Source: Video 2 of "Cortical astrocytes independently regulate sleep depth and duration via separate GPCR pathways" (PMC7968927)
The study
The authors image calcium in astrocytes of the mouse visual cortex (V1) by two-photon microscopy while recording brain and muscle electrical activity and locomotion. Adult mice are head-fixed on a treadmill and pass naturally between sleep and wake. Designer receptors (DREADDs) expressed in astrocytes are used to manipulate G-protein-coupled receptor signalling.

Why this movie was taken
It is part of checking what the Gi-coupled DREADD does to astrocyte calcium in unanaesthetised mice. Layer 2/3 V1 astrocytes express the calcium sensor GCaMP6f (shown in grey, brighter when calcium rises) and hM4D(Gi)-mCherry; the frames show a single greyscale channel. The mouse received the DREADD agonist CNO (1 mg/kg, intraperitoneal), as the label says. Single panel; no saline control is shown and sleep or wake is not marked. The movie covers 20 min, acquired at about 1.7 frames per second according to the methods and played at 30 Hz; the start time relative to the injection is not given. Many file frames are repeats. Scale bar 50 µm.

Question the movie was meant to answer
What does astrocyte calcium activity look like when the Gi-DREADD is activated by CNO in a living, unanaesthetised mouse?

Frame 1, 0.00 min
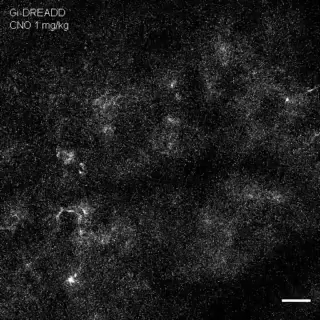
These are protoplasmic astrocytes in layer 2/3 of visual cortex, each filling its own territory with a sponge of fine processes and sending endfeet onto blood vessels. Their calcium normally rises in brief local events within processes and, less often, in surges across whole cells or many neighbours. Much of it, especially in somata, comes from the endoplasmic reticulum through IP3 receptors, driven by transmitters such as noradrenaline acting on Gq-coupled receptors. CNO is used here to engage hM4D(Gi). Gi classically lowers cAMP and quiets neurons, but in astrocytes other studies disagree: hM4D(Gi) raised calcium in some, with Gβγ acting on IP3 receptors as one explanation, and gave no consistent rise in others (PMC8451082). The direction of the effect is therefore a real question.

At this moment most of the network appears to be at low calcium: GCaMP6f is dim and patchy, with faint hazes about the size of single arbors and a few brighter spots that are probably somata or thick processes. A bright arc bordering a dark, roughly 40 µm space probably marks endfeet along a vessel wall. Because GCaMP brightness also depends on expression and on how much cell lies in the plane, one frame cannot separate resting fluorescence from ongoing events, nor show whether CNO has already acted.

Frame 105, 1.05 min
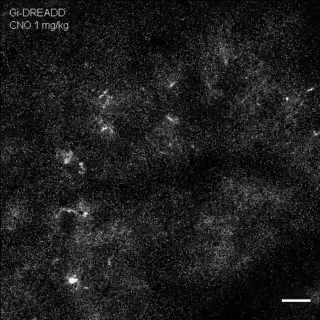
The astrocytes are signalling in small compartments, with no surge spreading through whole cells or between neighbours. In the left half of the field, one astrocyte's branch next to its likely centre flares near 0.70 min and has dimmed by 0.88 min. A different arbor, beside the presumed vessel, then lights a spot a few micrometres wide that is gone by 1.05 min. The brightest patch, below the vessel, falls within the first 10 s, stays low and flares again at 1.05 min, so part of its brightness was calcium activity and not just expression. Each flare stays within its arbor, and they occur at different times.

Such events probably reflect brief local calcium release or entry that pumps clear within seconds. The endfoot arc persists, which suggests mostly resting fluorescence, although its fading side could reflect a slight focus shift. Local activity clearly continues with CNO on board, but without a saline control, Gi-driven events cannot be told from spontaneous ones.

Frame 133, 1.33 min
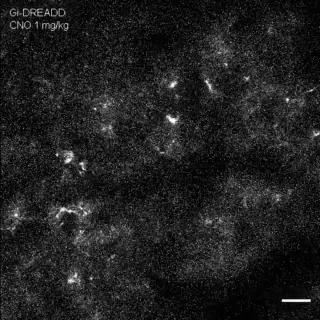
The astrocytes now fire together: a calcium surge sweeps through much of the network, peaks at about 1.17 min and needs some 10 s to clear. By 1.10 min GCaMP6f has risen in several separate arbors, and at 1.14 min fine processes in most territories light up while the dark gaps between them stay put, which argues against a focus shift. Recruitment across some 500 µm in under 6 s is too fast for typical gap-junction waves. A shared input is more likely, probably noradrenaline released with arousal or movement and acting through Gq and IP3, though behaviour is not shown and a Gi contribution cannot be excluded.

Recovery is uneven. Fine arbors fall to half within a few seconds, while two compact spots and a short process beside a dark gap, probably thick processes or endfeet, join at the peak and stay high for about 10 s more, perhaps because they clear calcium more slowly. The perivascular arc also brightens and outlasts the peak, so my earlier reading of it as mostly resting fluorescence was too simple.

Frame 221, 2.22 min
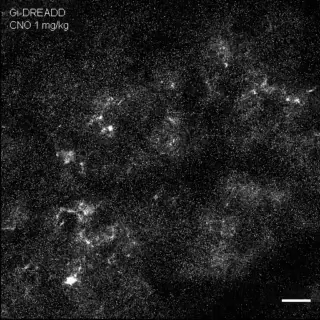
The network settles after the surge, then several astrocytes raise calcium together again, about 65 s after the first peak. The two late compact spots have dropped sharply by 1.48 min, so their slower clearance takes seconds rather than leaving a lasting plateau. Until 2.07 min the astrocytes show mostly small, asynchronous flares, while the perivascular arc stays fairly steady, suggesting appreciable resting fluorescence with calcium responses on top.

At 2.22 min, branches light in separate territories: around the vessel, in the left-centre arbor, and along one arbor at upper right. The brightest response is in the compact patch below the vessel. Other astrocytes at lower right change little, so this looks patchier than the first surge, though with samples about 9 s apart it could be a rising or fading phase. Distant cells joining suggests a shared input, perhaps noradrenergic, with differing thresholds or store filling selecting responders. Clearly Gi-DREADD activation, if established, has not abolished coordinated calcium signalling.

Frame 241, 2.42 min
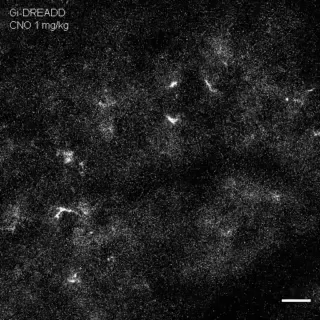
The astrocytes complete a second network-wide surge, so 2.22 min was its rising phase. Within about 2 s, GCaMP6f rises along branches in nearly every visible territory, including the lower-right astrocytes that had seemed unresponsive. They were later, not excluded. Such rapid recruitment again favours a shared input, probably noradrenaline acting through Gq and IP3, over cell-to-cell spread. Nearly as much of the network takes part as before, but the average calcium rise is only about two-thirds of the first surge.

Calcium then falls over roughly 10 s, first in the fine arbors. Meanwhile a few short, thick structures at upper centre brighten from 2.29 min and still stand out at 2.42 min. Two flank a dark gap, and the established perivascular arc also outlasts the arbors, so these late responders may be endfeet rather than somata. Slower release or clearance in such thick compartments could explain the delay. Two surges about 67 s apart show that most of the release machinery is usable again within a minute. The smaller size could mean incomplete recovery or a weaker input, and a Gi effect on either is not shown.

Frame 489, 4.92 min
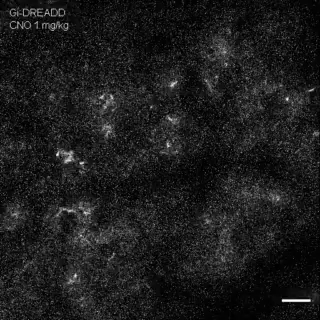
The astrocytes make one small, coordinated after-response and then return to local signalling. At 2.58-2.62 min, about 20 s after the second surge, calcium rises modestly in both left-centre compartments, the junction of the arc with its arbor, upper-right branches, the upper-centre spots and lower-right astrocytes, then clears within about 10 s. The scattered sites suggest a weak shared input, or one reaching a network still recovering.

After that, single compartments flare while neighbouring branches, and usually the rest of the same arbor, stay dim. A small process below the vessel brightens at 3.26 and again at 4.08 min. The arc's junction brightens around 3.26-3.67 min, and an arbor in the centre lights near 3.67 and again at 4.92 min. Sites that fire repeatedly, out of step with each other, suggest local triggers. In other work, much of this microdomain activity persists without IP3R2, so calcium entry or mitochondrial release may contribute.

The upper-centre thick structures have dimmed by 2.83 min. The arc also falls but stays visible, consistent with a resting signal beneath its calcium responses.

No full surge occurs, perhaps because arousal input is low. The local flares cannot be assigned to Gi without a control.

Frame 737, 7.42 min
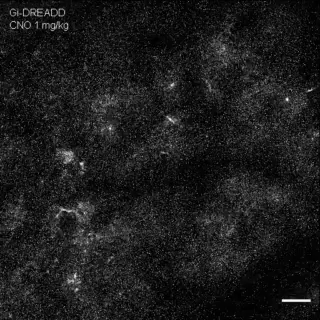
The astrocytes stay in the local mode, and endfoot calcium now shows its own compartments. At 5.33 min a short process on the lower edge of the presumed vessel flares while the upper arc changes little. By 5.76 min that site has faded, and calcium has risen where the arc curves down to meet its neighbouring arbor, subsiding by 6.17 min. Separate endfeet probably fire independently, although a signal travelling around the wall is not excluded. Endfoot calcium can influence vessel tone in other work, but this gap shows no clear change in width.

Elsewhere, the left-centre arbor is quiet at 6.58 min, then both its compartments flare at 6.81. Weaker upper branches remain lit at 7.01 and dim by 7.42. A tiny process below the vessel, lit at 4.92 min, fires again at 7.01, supporting recurrent hotspots with local triggers. The compact patch above the vessel stays bright throughout, suggesting high resting fluorescence with small events on top.

No network surge occurs in this interval, so whatever shared input recruits these cells is absent or too weak.

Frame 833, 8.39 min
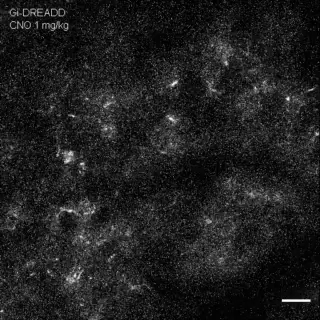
The astrocytes still signal mainly in local compartments, but small groups of territories begin to fire together. At 7.58 min a short process in the left-centre arbor flares and dims by 7.74. At 7.86 min the lower left-centre compartment lights strongly while the arc's junction, upper-right branches and the recurrent hotspot below and beside the vessel also rise. This is a brief partial event, a tenth of the size of a surge. By 7.90 min a forked branch where the arbor meets the arc remains lit, with two small sites at lower left, and by 8.06 most have faded while the hotspot flares again. The left-centre arbor fires once more at 8.23.

From 8.31 min a second modest rise spreads over the left-centre, central and upper-right arbors, and at 8.39 min it includes the upper-centre thick structures, the patch below the vessel and several lower-left processes. A weak shared input, perhaps noradrenergic, could recruit the most excitable compartments on both occasions; chance overlap is less likely when the sites are so scattered. Gi activation may contribute, but this movie cannot show it.

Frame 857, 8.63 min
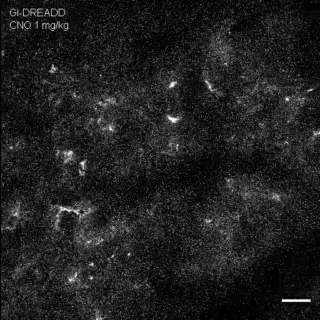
The astrocytes fire a third network-wide surge, and 8.31-8.39 min now looks like its weak prelude. Within about 2.5 s GCaMP6f rises along branches in most territories, and by 8.47 min almost the whole visible network is active. This is the largest surge so far and follows the longest quiet spell, about six minutes, as expected if rested stores release more or if a stronger arousal follows calm. Near-simultaneous recruitment again favours a shared input, probably noradrenaline, although a Gi contribution remains possible.

This surge also suggests an order within cells. The patch below the vessel first lights as branching processes at 8.43 min, then fills into a compact, bright centre at 8.47, perhaps a soma. Inward spread from processes has been reported in other astrocytes (PMC10278990), though a slight axial shift could contribute here.

The fine arbors fall to half by 8.51 min and are close to baseline by 8.59. The perivascular arc, the two thick structures flanking the upper-centre gap and a small process beside the left patch stay bright longer. The gap-flanking structures also outlasted the second surge, which points to stable, compartment-specific release or clearance, plausibly in endfeet.

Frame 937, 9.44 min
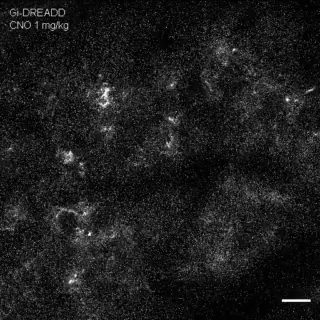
The astrocytes drop out of the third surge and return to local signalling, and one arbor is strongly active again within about a minute. The late-responding structures flanking the upper-centre gap have already dimmed by 8.76 min, so their prolonged calcium again clears within seconds. A tiny process below the vessel lights at 8.90 and 9.03 min, joined by a neighbouring short process, and both are dim by 9.16. At that moment calcium rises where the perivascular arc meets its arbor, the site that flared repeatedly before.

The left-centre arbor begins a modest rise around 9.16-9.30 min, then fills a branched stretch roughly 40 µm long by 9.44, while its lower part stays weaker. Release there probably recruited neighbouring stores or branches without engaging the whole cell. A central arbor flares alongside it, but the lower-right astrocytes barely change. This could be chance overlap or another surge's onset, and a Gi contribution cannot be resolved.

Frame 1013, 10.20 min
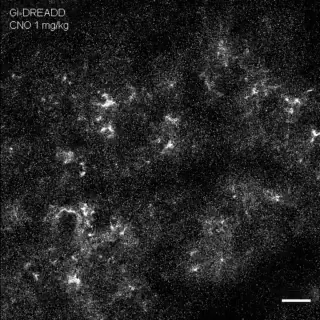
The astrocytes quiet down, then raise calcium together again at 10.20 min, about 100 s after the third surge. The 9.44 min flare was not a surge onset: the left-centre arbor's upper branches shrink back by 9.57 min and are dim by 9.69. The lower part, weak then, flares by 10.07 min while the upper part stays dim, so the two act as separate compartments, or possibly separate cells.

By 10.20 min both are active, along with branches in the central and right-hand territories, the process descending from the perivascular arc, and small lower-right sites that had barely responded. Such scattered recruitment within 8 s again favours a shared input, probably noradrenergic. The gap-flanking structures, which outlasted earlier surges, have risen only modestly, suggesting a rising phase.

The compact patch above the vessel does not join in and even looks dimmer, so responsiveness differs between compartments. Coordinated signalling persists after CNO, but Gi's contribution remains unresolved.

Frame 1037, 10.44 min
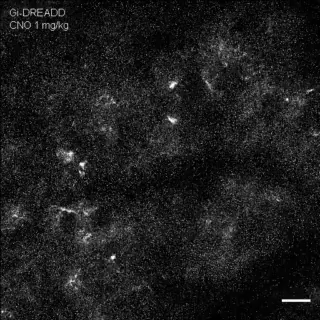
The astrocytes complete a fourth network-wide surge, so 10.20 min was its rising phase. GCaMP6f peaks at 10.24-10.28 min, with branches lit in nearly every territory, including the lower-right astrocytes. Fine arbors are mostly dim by 10.36. Recruitment this fast again favours a shared input, probably noradrenergic.

The late responders follow a familiar order. The two upper-centre spots brighten from 10.24 min and outlast the arbors, as does the nearby gap-flanking process, which fades only by 10.44. Around the vessel, the lit arc extends down the left wall through 10.32, then dims back to its top, probably as more endfoot membrane joins briefly. The patch above the vessel shows extra branches at 10.28 and, with its small neighbour, stays bright to 10.44, so I was wrong that it does not join in; it was late.

A process below and beside the vessel lights at 10.28, dims, and fires again at 10.44 as the network quiets, suggesting local release can recover within about 10 s. Gi's role remains unresolved.

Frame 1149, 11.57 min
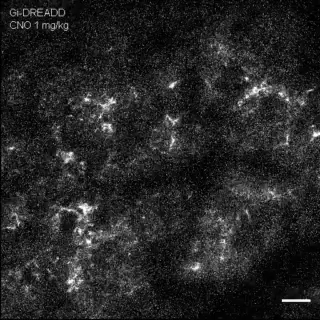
The astrocytes spend about a minute in local signalling, then enter what appears to be a fifth network-wide surge, roughly 80 s after the fourth. The hotspot below and beside the vessel fires at about 11.09 min, is lit at 11.20, dark by 11.38 and flares strongly again at 11.45, so it recovers within about 20 s. The lower left-centre compartment flares at 11.01 and again at 11.20 while its upper part is weaker, again suggesting local triggers.

Nearly the whole network is quiet at 11.38 min. By 11.57, calcium has risen in both left-centre compartments, the endfoot junction and arbor beside the vessel, lower-right astrocytes and a beaded chain of processes at upper right. Distant cells joining within a few seconds favours a shared input, probably noradrenergic, over build-up from local flares.

The late-responding gap-flanking process is still dim, so this is probably early in the surge. The hotspot is dark too, only 7 s after its own flare, which fits stores still refilling. Surges recur at irregular intervals, as fluctuating arousal would predict; Gi's contribution remains unresolved.

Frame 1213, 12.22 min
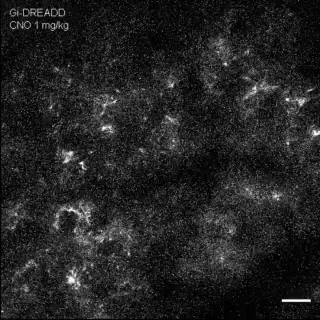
The astrocytes complete the fifth surge, go quiet, and then raise calcium together again at 12.22 min, only about 40 s later. At 11.68 min the beaded upper-right processes and most lower-right arbors have already faded, while the gap-flanking process, a compact spot in the central arbor and the arc along the vessel are bright. These late responders persist to 11.78 and are dim by 11.90. The process below and beside the vessel, probably the recurrent hotspot, lights at 11.68, so it was late rather than unable to respond.

Between 11.90 and 12.11 little fires beyond brief flares near the arc's junction with its arbor. By 12.22, branches in upper-right, left-centre, perivascular and lower-right territories are active, and the lit arc again reaches down the left wall. The gap-flanking process remains dim, so this is probably a sixth surge still building, or a weaker one. Recruitment within about 7 s favours another shared input, probably noradrenergic, and many stores must be releasable again within 40 s. Gi's contribution remains unresolved.

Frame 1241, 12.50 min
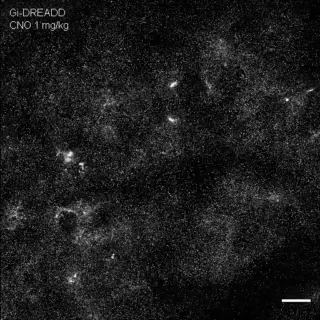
The astrocytes complete a sixth network-wide surge about 40 s after the fifth, so 12.22 min was its rising phase, but the response is weaker: calcium rises on average little more than half as much as in the fifth surge, and in fewer territories. GCaMP6f holds a low plateau from 12.27 to 12.34 min and then falls over about 7 s, so this surge is longer than the others. A drawn-out, weaker input, probably noradrenergic, could explain this. So could stores or receptors only partly recovered after 40 s.

Compartments join in sequence. The two upper-centre spots brighten from 12.27 min and the gap-flanking process by 12.31. The patch above the vessel lights a branch toward the vessel only at 12.31-12.36, although a slight axial shift could alter which branches lie in focus. The perivascular arc outlasts the arbors, dimming after 12.41, while the two spots remain bright at 12.50.

The hotspot below and beside the vessel flares at 12.45, after the network quiets, supporting a local trigger or delayed release. Gi's contribution remains unresolved.

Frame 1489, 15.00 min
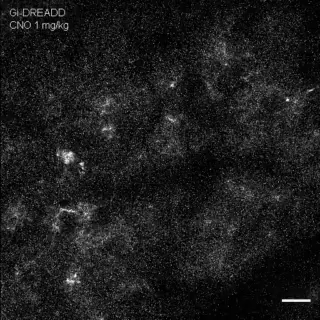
The astrocytes return to local signalling, with no network surge. The two upper-centre spots drop from their post-surge level by 12.91 min. Endfoot calcium again looks compartmental: the right side of the vessel wall lights at 13.34, the arc's junction with its arbor at 14.16, and the left wall at 15.00. Left-wall extension therefore does not require a surge, although slight focus changes may expose different parts of the wall.

At 13.75 min the patch below the vessel fills to a compact, bright centre, as it did in the third surge, and is back to its dimmer form within about 2 s. A process in the neighbouring arbor lights with it, but the network as a whole stays at baseline, so these are brief local events and a compact centre does not need a surge.

The patch above the vessel grows gradually brighter from about 14 min, roughly a fifth above its earlier level, together with part of the tissue beside it. That could be a slow rise in resting calcium, but slight tilt or axial drift could do the same.

The two left-centre compartments are co-active in several samples, so they are less independent than I suggested, perhaps through shared input or coupling. Gi's contribution remains unresolved.

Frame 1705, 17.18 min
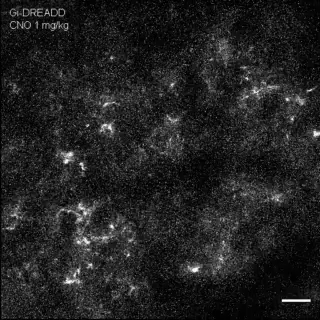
The astrocytes stay in local signalling for about two more minutes, then raise calcium together at 17.18 min, probably early in a seventh network-wide surge. The left endfoot wall, lit at 15.00, soon dims. A branch near the arc's junction flares at 15.36, and the junction itself more strongly near 15.45 and 16.49. At 16.81 a short process lights alone in the arbor beside the vessel and is dark within about 2 s. The arbor is quiet again until 17.14, so the active stretch roughly 60 µm long that lights there by 17.18 was not seeded by that flare. The hotspot below and beside the vessel fires several times between 16.9 and 17.1.

Both left-centre compartments, the beaded upper-right chain and a compact lower-right site, perhaps a soma, are also active at 17.18. The lower-right site is already near its maximum, as in earlier surges, where it usually leads the network by one sample. Such distant co-activation again favours a shared input, probably noradrenergic. The two upper-centre spots and the patch above the vessel have not brightened, which fits their late responses before. No surge occurred for almost five minutes, consistent with a long lull in arousal. Gi's contribution remains unresolved.

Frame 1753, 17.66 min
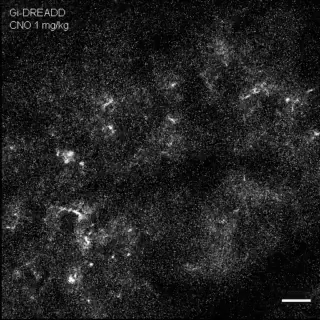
The astrocytes complete a seventh network-wide surge, so 17.18 min was its rising phase. By 17.22-17.26 GCaMP6f is high along branches in most territories, and fine arbors are mostly dim by 17.34, which again favours a brief shared input, probably noradrenergic. After almost five quiet minutes it is about twice the size of the sixth. The compact lower-right site leads: it is at its height at 17.18 and has lost most of its calcium by 17.26, while the rest peaks. It did much the same in earlier surges, so it is a reproducible early responder, perhaps with a lower threshold or denser input.

The patch below the vessel turns from branches into a compact, bright centre by 17.26, as in the third surge. The two upper-centre spots and gap-flanking process outlast the arbors, the process dimming by 17.42 and the spots more slowly. The arc stays lit as its left-wall extension withdraws.

After a quiet period, calcium rises modestly at 17.66 in upper-right branches, both left-centre compartments and below the arc's junction. This could begin another surge, only about 24 s after the peak, or be overlapping local events. Gi's contribution remains unresolved.

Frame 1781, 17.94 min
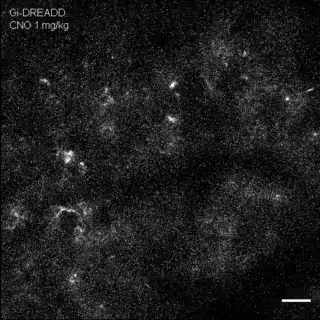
The astrocytes fire an eighth network-wide surge, so 17.66 min was its onset. GCaMP6f spreads along branches in many territories by 17.71, including the lower-right astrocytes, and peaks at 17.75, only about 30 s after the seventh surge. This is the shortest interval so far, and the response is about half the size of the seventh and reaches fewer territories. A second pulse of shared input, probably noradrenergic, could explain the timing. The smaller size suggests that stores or receptors have only partly recovered after 30 s, or that this pulse is weaker.

Most fine arbors dim by 17.80, while the gap-flanking process and two upper-centre spots stay bright. The process fades by 17.94 and the lower spot is dimming, repeating the late-responder order.

The patch below the vessel has a compact bright centre by 17.71, shows branches at 17.75, then looks compact again. This weakens my idea of inward spread to a soma; slight axial movement could alternately bring centre and branches into focus.

As the network quiets, a small upper-left process lights at 17.94, probably a local event. Gi's contribution remains unresolved.

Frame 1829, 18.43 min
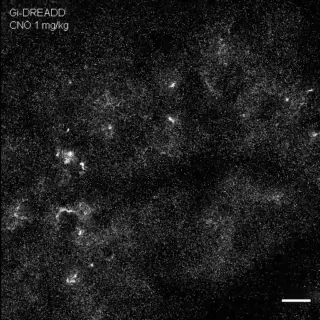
The astrocytes spend about 15 s in local signalling, then fire a ninth network-wide surge, roughly 31 s after the eighth peak. The upper-left process darkens by 18.02 min, as expected of a local event. The hotspot below and beside the vessel flares at 18.10, is dark at 18.19 and lights again with the surge at 18.27, which again suggests release can recover within about 10 s.

At 18.19, faint streaks along the arbor beside the vessel and in the lower-right territory are probably the onset. By 18.27 calcium is high in branches of many territories; by 18.35 most have dimmed, while the gap-flanking process, two upper-centre spots and left endfoot wall are bright. The process and wall fade by 18.43. Like the eighth, this surge is about half the size of the seventh, and the late responders are weaker too.

Three surges now come about 30 s apart after almost five minutes with none, and the two that follow a short interval are the small ones. Fluctuating noradrenaline could pace them: in NREM sleep it oscillates at about 0.02 Hz, a cycle of roughly 50 s (PMC13524380). Incomplete store refilling or falling input could limit their size. Gi's contribution remains unresolved.

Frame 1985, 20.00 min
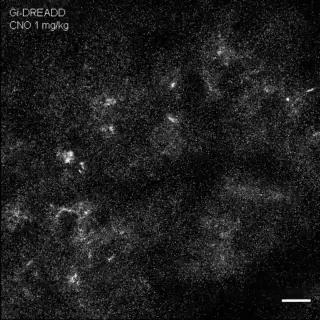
The astrocytes make one small after-response at 18.59-18.67 min, about 21 s after the ninth surge, in left-centre, upper-right and lower-right branches, the endfoot wall and the patch below the vessel. It resembles a weak shared input and fades within about 7 s. They then end the movie in local signalling, with no further surge.

The hotspot below and beside the vessel keeps firing at the same place: it is lit at 18.67, 18.79 and 18.95 min, dark at 19.21, lit weakly at 19.48, strongly at 19.72, dark by 19.74 and weakly lit again at 20.00. A second small site roughly 35 µm away, nearer the patch below the vessel, lights separately at 18.43 and 18.67. Such repeated firing at one site suggests a local trigger with stores that refill within seconds to tens of seconds. The arc's junction is active at 18.69 and 19.74, when the patch below the vessel is also bright without a full surge.

At 20.00, modest activity in both left-centre compartments, upper-right branches and lower-left processes leaves the network average at baseline.

Overall, nine coordinated surges, probably noradrenergic, ride on continual local events, so astrocyte calcium is plainly not silenced after CNO. Whether Gi signalling raises or patterns it needs the saline comparison.

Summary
Layer 2/3 astrocytes signal in two modes after CNO. In the local mode, single processes or endfeet raise calcium for seconds while neighbours stay dim, as across 2.83-7.42 and 12.91-16.81 min. Some sites fire repeatedly, suggesting local release or entry with refilling in tens of seconds or less.

In the coordinated mode, branches in most territories light within seconds, then fade over about 10 s, fine arbors usually first. There are nine such surges, at about 1.17, 2.28, 8.47, 10.28, 11.61, 12.30, 17.24, 17.74 and 18.27 min, plus small partial rises near 2.6, 7.9 and 18.6 min. Distant cells join too quickly for typical gap-junction waves, so a shared input is more likely, probably noradrenaline acting through Gq, IP3 and endoplasmic reticulum stores. In mouse visual cortex, astrocyte calcium follows increases in arousal even without movement (PMC10089924). Surges after long quiet are about twice the size of those that follow another within 30-40 s. Perivascular and other thick structures often outlast the arbors. The network ends in local signalling at 20.00 min with average resting GCaMP6f unchanged, although the patch above the vessel and tissue near it become brighter from about 14 min, perhaps by focus drift.

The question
The movie answers this partly. It clearly shows what activity looks like after CNO: continual local events (4.92, 15.00 and 20.00 min) punctuated by network-wide surges (1.17, 8.47, 12.30, 17.74 min; rising phase at 10.20). Astrocyte calcium is therefore not silenced, and both release and recovery keep working for 20 min. The paper's Gq-DREADD movie is a contrast: strong early calcium, then a fall to little activity.

It does not show that Gi signalling causes, increases or patterns these events. The paper's movie of endogenous activity, also 20 min, has ten network-wide rises of similar duration and irregular spacing, several of them small and all while the mouse is labelled awake. Spontaneous, arousal-driven activity could thus account for the surges here. One movie of each kind cannot compare rates or sizes, there is no saline or pre-CNO period, the injection time is unknown, and sleep, wake and movement are unmarked. A Gβγ-driven increase would also be compatible.

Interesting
1. Surge size follows the preceding interval: after 5-6 min of quiet the average rise is about twice that after 30-40 s (8.47 and 17.24 against 12.30, 17.74 and 18.27 min). The endogenous movie shows the same trend. Partly refilled stores or desensitised receptors could limit the second response, or arousal pulses may weaken in a cluster. I am fairly confident in the relation, not in the cause. Evoke paired arousals at set intervals with a noradrenaline sensor and store calcium imaging.

2. The upper-centre spots and gap-flanking process repeatedly outlast surges (2.42, 8.55, 11.68, 17.80 min), while a compact lower-right site usually leads by a few seconds. If the late responders are endfeet or thick branches, slower release or clearance there could prolong signals to vessels. I am fairly confident in the order, less in the identity. Label vessels and somata, image in three dimensions and compare onset and decay.

3. A hotspot near the vessel fires dozens of times, at a median interval of about 24 s and sometimes within about 10 s (10.28 and 10.44; 18.10 and 18.27 min). Local synaptic input, mitochondrial release or calcium entry could drive it. I am fairly confident that it recurs, but not of the source. Test with IP3R2 knockout, calcium-channel block and simultaneous imaging of nearby axons.

